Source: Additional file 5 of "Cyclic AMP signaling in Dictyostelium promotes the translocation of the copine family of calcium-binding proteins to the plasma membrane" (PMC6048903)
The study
Copines are proteins with two C2 domains (which can bind phospholipids in a calcium-dependent way) and an A domain. The authors express five Dictyostelium copines, each tagged with GFP at one end or the other, and study where they are in cells and how they bind membranes and lipids.

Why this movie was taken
It is one of a series testing each tagged copine, and GFP alone, with a natural stimulus. Live Dictyostelium discoideum cells (wild-type axenic strain NC4A2) express CpnB with GFP at its C-terminus (green). They were starved for 1 h, pulsed with 50 nM cAMP every 6 min for 5 h, then plated with 2 mM caffeine (which stops the cells making their own cAMP) and 2 mM calcium chloride. The whole dish was stimulated with 5 µM cAMP. Single-panel laser scanning confocal view, 60x oil objective, one image every 3 s, 21 frames (about 1 min). No clock or scale bar is seen in the two frames checked; the exact moment of stimulation relative to the first frame is not stated.

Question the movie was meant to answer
Does the distribution of CpnB-GFP within the cell change after cAMP is added, and if so, when, where and for how long?

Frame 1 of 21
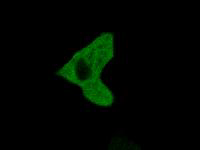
This is a starved Dictyostelium amoeba, pulsed with cAMP to bring on the aggregation programme, in which cells express cAMP receptors (mainly cAR1) and use cAMP as their chemoattractant. In such cells, a uniform dose of cAMP is known to activate G proteins, PI3-kinase and Ras within seconds, let calcium into the cytosol and trigger a brief burst of cortical actin. Caffeine suppresses the cell's own cAMP production, so the added dose should dominate, and the calcium in the medium supports influx. CpnB carries two C2 domains that could dock on acidic phospholipids when calcium rises, so the test is whether CpnB-GFP leaves the cytosol for a membrane, and how briefly.

For now CpnB looks mostly soluble: the tagged protein fills the cytoplasm almost evenly, with no continuous rim at the plasma membrane. It is largely excluded from one large oval compartment, either the nucleus or a big vacuole; this frame cannot decide. The cell is polarised or recently motile, with two broad lobes, probably pseudopods, and a tapered end that may be its rear, though two touching cells cannot be excluded. The pattern resembles an unstimulated state, but the time of cAMP addition is unknown.

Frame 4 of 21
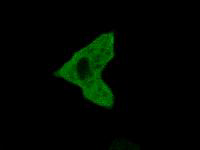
CpnB stays in the cytosol over these 9 s. The tagged protein still fills both lobes and the tapered end, and neither the plasma membrane nor the border of the oval compartment gains a lasting rim. A slightly stronger edge on the upper lobe appears only in the current frame, too little to call recruitment. If cAMP is already acting, any calcium rise has not yet visibly drawn CpnB onto membranes; equally, the stimulus may not have reached the cell.

The cell is still remodelling its edge: both lobes sharpen at their outer corners and the tapered end lengthens slightly, probably through small, local actin-driven changes, with no sign of global rounding or cringing. Small CpnB-free spots become clearer in both lobes, probably endosomes or contractile vacuole elements moving through the optical section. The oval compartment looks somewhat narrower, but a slight focus change could do that, so nucleus versus vacuole remains open.

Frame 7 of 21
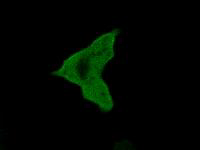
CpnB begins to gather at the cell edge at the very end of this interval, while most of it is still cytosolic. In the last 3 s the outer edge of the upper lobe brightens most, and a thinner line appears along the margin between the tapered end and that lobe. In the same step the cytoplasm dims by about 7%, most visibly in the upper lobe, while the whole cell's signal barely changes. A loss from the interior matched by a gain at the edge fits C2 domains starting to dock on the inner leaflet as calcium rises, although one frame must still be confirmed by persistence, and calcium is not measured.

The cell keeps reshaping: a thin, dim projection grows from the upper lobe's corner, the lower lobe's tip advances as a blunt bulge, and the tapered end narrows. This is probably local actin-driven protrusion, without global cringing. The oval compartment blurs, probably by shifting out of focus, and gains no lasting rim of CpnB.

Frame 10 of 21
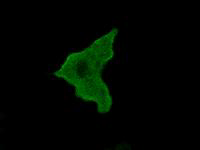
CpnB has now moved onto the plasma membrane, although most of it remains in the cytosol. The edge signal peaks about 3 s into this interval, when the upper lobe's outer side is by far the brightest stretch, and then evens out: the upper lobe weakens while the lower lobe's edges strengthen. More than half of the cell margin is now at least a fifth brighter than the cytoplasm behind it, against roughly a tenth or less in most earlier frames. The cytoplasm has dimmed by about 11% since just before the rim appeared, while the whole cell's signal is conserved, so protein is probably being redistributed from cytosol to membrane. Calcium-dependent docking of the C2 domains on inner-leaflet lipids is the likely cause, though calcium is not measured. The oval compartment's border still gains no rim.

The cell is also changing shape faster. A broad bulge pushes out from the side of the lower lobe facing the tapered end, mostly within one 3 s step, and cytoplasm fills the thin upper projection. The tapered end first draws out into a faint thread, then becomes blunter. Actin-driven protrusion with rear contraction would explain this; it may be a cAMP response, but ordinary motility could look the same.

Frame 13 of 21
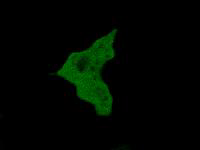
CpnB leaves the plasma membrane and returns to the cytosol. The rim is already weaker at the start of this interval, lingers longest between the tapered end and the upper lobe, and is essentially gone by the end, having lasted about 15 s. As it fades the cytoplasm brightens step by step, regaining about three quarters of what it had lost, while the whole cell's signal stays level. Loss from the membrane matched by gain in the cytosol is what reversible binding would give, and bleaching could not produce it. A brief calcium rise, with the C2 domains releasing lipid as calcium is pumped out, would explain the reversal, but calcium is not measured. The cell's outline stays just as crisp after the rim has gone, so a steeper edge is an unlikely source of the signal.

The cell body draws back slightly at the tapered end, making the thin thread beyond it clearer, probably a retraction fibre, which supports this end being a rear. Meanwhile the lower lobe's tip widens and advances, mostly in the last 3 s. Small CpnB-free vesicles become clearer near the oval compartment, without CpnB rims.

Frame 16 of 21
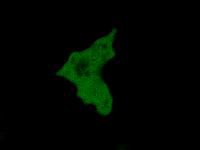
CpnB stays in the cytosol, and the membrane signal has not returned as a sustained rim. Thin traces along the tapered end and the outer side of the lower lobe are still visible 3 s into this interval, but they are weak and patchy and do not build up. The cytoplasm holds the level it regained when the rim faded. This fits a brief membrane association that has ended, probably because calcium has fallen and the C2 domains have let go of lipid.

The cell's advance has stalled: the lower lobe's tip changes from square to rounded without moving forward, and a small bump forms on the side facing the tapered end in the last 3 s. Local actin turnover probably explains both. The tapered end keeps its point while the thin thread beyond it fades, so the fibre may have been drawn in or left the optical section. CpnB-free vesicles come and go, and the oval compartment blurs and widens, probably through movement in depth; neither acquires a CpnB rim.

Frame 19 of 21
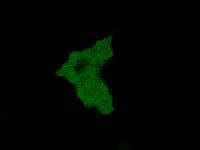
CpnB remains cytosolic, and about 18 s after the membrane signal faded there is still no second recruitment. Only weak, patchy traces flicker beside the tapered end and at the lobe corners, no stronger than before the rim formed. This fits a single, brief membrane association, with any new calcium rise in this period too small to draw CpnB back.

The cell now withdraws the thin projection of its upper lobe, mostly within one 3 s step, leaving a barely visible thread. Loss of actin support or local myosin-driven contraction could explain this, though the tip may partly have left the optical section. In the same step the concave margin between the lobes turns dim and soft, probably because the cell thins or lifts there. Meanwhile, the lower lobe fills out on the side facing the tapered end and forms a blunt bump there, while its tip stays put, so protrusion is being redistributed without net advance.

The oval compartment becomes compact and dark again after blurring, supporting movement in depth, and still gains no CpnB rim.

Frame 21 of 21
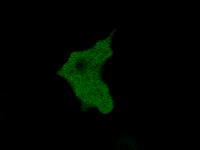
CpnB ends the movie as it began, mostly in the cytosol. Over these last 6 s only thin, patchy traces show along the margin between the tapered end and the upper lobe, and no second recruitment builds. The whole cell dims by nearly a tenth with no gain at the edge, which fits bleaching or drift out of focus and not another redistribution. Across the minute the response is one membrane association lasting about 15 s, paired with a dip and recovery of the cytosol. It fits C2 domains briefly binding the plasma membrane as calcium rises, but without a calcium reporter or an exact stimulus time the trigger remains inferred.

The lower lobe draws back the blunt bump facing the tapered end, mostly in the last 3 s, leaving a small, dim point, probably as its actin support is lost. The upper lobe's corner narrows further into a clearer thread, which looks like a retraction fibre still attached. The tapered end also dims, probably as it thins or leaves the section. The oval compartment becomes rounder without clearly changing its area and has no CpnB rim; its identity stays unresolved.

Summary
Starved Dictyostelium cells detect cAMP through surface receptors. In other work, a uniform dose raises cytosolic calcium, peaking at about 12 s, returning toward baseline within 50 s and requiring calcium in the medium (PMC13696953). CpnB's C2 domains could then dock on acidic lipids of the plasma membrane and let go as calcium falls.

In this cell CpnB-GFP was almost evenly cytosolic until about 15 s. A thin, patchy edge signal appeared at about 18 s, was strongest from 21 to 27 s, first along the upper lobe and then more evenly, and was gone by 36 s. The cytosol dimmed by about 11% as the edge brightened and regained most of that as the edge faded, while total signal stayed level: a reversible translocation. The slow dimming at the start and the whole-cell dimming after about 40 s are separate, probably bleaching or focus.

Meanwhile the cell kept remodelling, probably through actin and myosin. The lower lobe advanced until about 36 s and then stalled, the tapered end left a thread, and the upper projection, grown from about 12 s, withdrew to a thread after about 48 s.

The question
Yes: part of the CpnB-GFP moves to the plasma membrane, from about 18 to 33 s of movie time, and then returns to the cytosol; most stays cytosolic throughout. Frames 8 to 10 show the peak, frames 1 to 6 no sustained rim before it, and frames 13 to 21 no return. No internal compartment gained a rim.

Edge geometry is an unlikely source: the outline stays crisp after the rim has gone, and in the companion movie of GFP alone the edges move without any rim. In the companion movie of CpnB tagged at its other end, a rim appears at the same time, peaks near 24 s, and the cytosol dips and recovers in the same way. That repeatable delay supports cAMP as the trigger. The exact moment of addition is unknown, calcium was not measured, and starved cells can show brief, repeated CpnA membrane binding without added cAMP (PMC1327671), so the causal link rests on few cells.

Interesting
The cell never visibly rounds up or cringes, although uniform cAMP often causes this in aggregation-competent cells, yet its CpnB responds. The calcium branch may have been engaged without a strong cortical contraction, or caffeine or CpnB-GFP expression may have altered the shape response. I am fairly sure of the shape, not the cause; a calcium reporter with an F-actin or Ras-activity reporter and timed cAMP delivery would test it.

The dark section of the oval CpnB-free compartment falls by nearly half, mostly between about 15 and 36 s, and then stays near that size. It could be a nucleus drifting in depth or a vacuole losing volume. A single large dark compartment also appears with other tagged copines but not with GFP alone; this would fit a nucleus that small GFP enters and the larger fusions do not, which is a guess. A nuclear marker, a contractile vacuole marker such as dajumin, and z-stacks would decide.

The upper lobe's outer edge gains CpnB first and most strongly, beside the growing projection. Calcium entry or acidic lipid might be concentrated there, or the membrane might be folded. The difference is clear at the peak but is one cell; imaging CpnB with a membrane dye and a phosphatidylserine probe would test it.

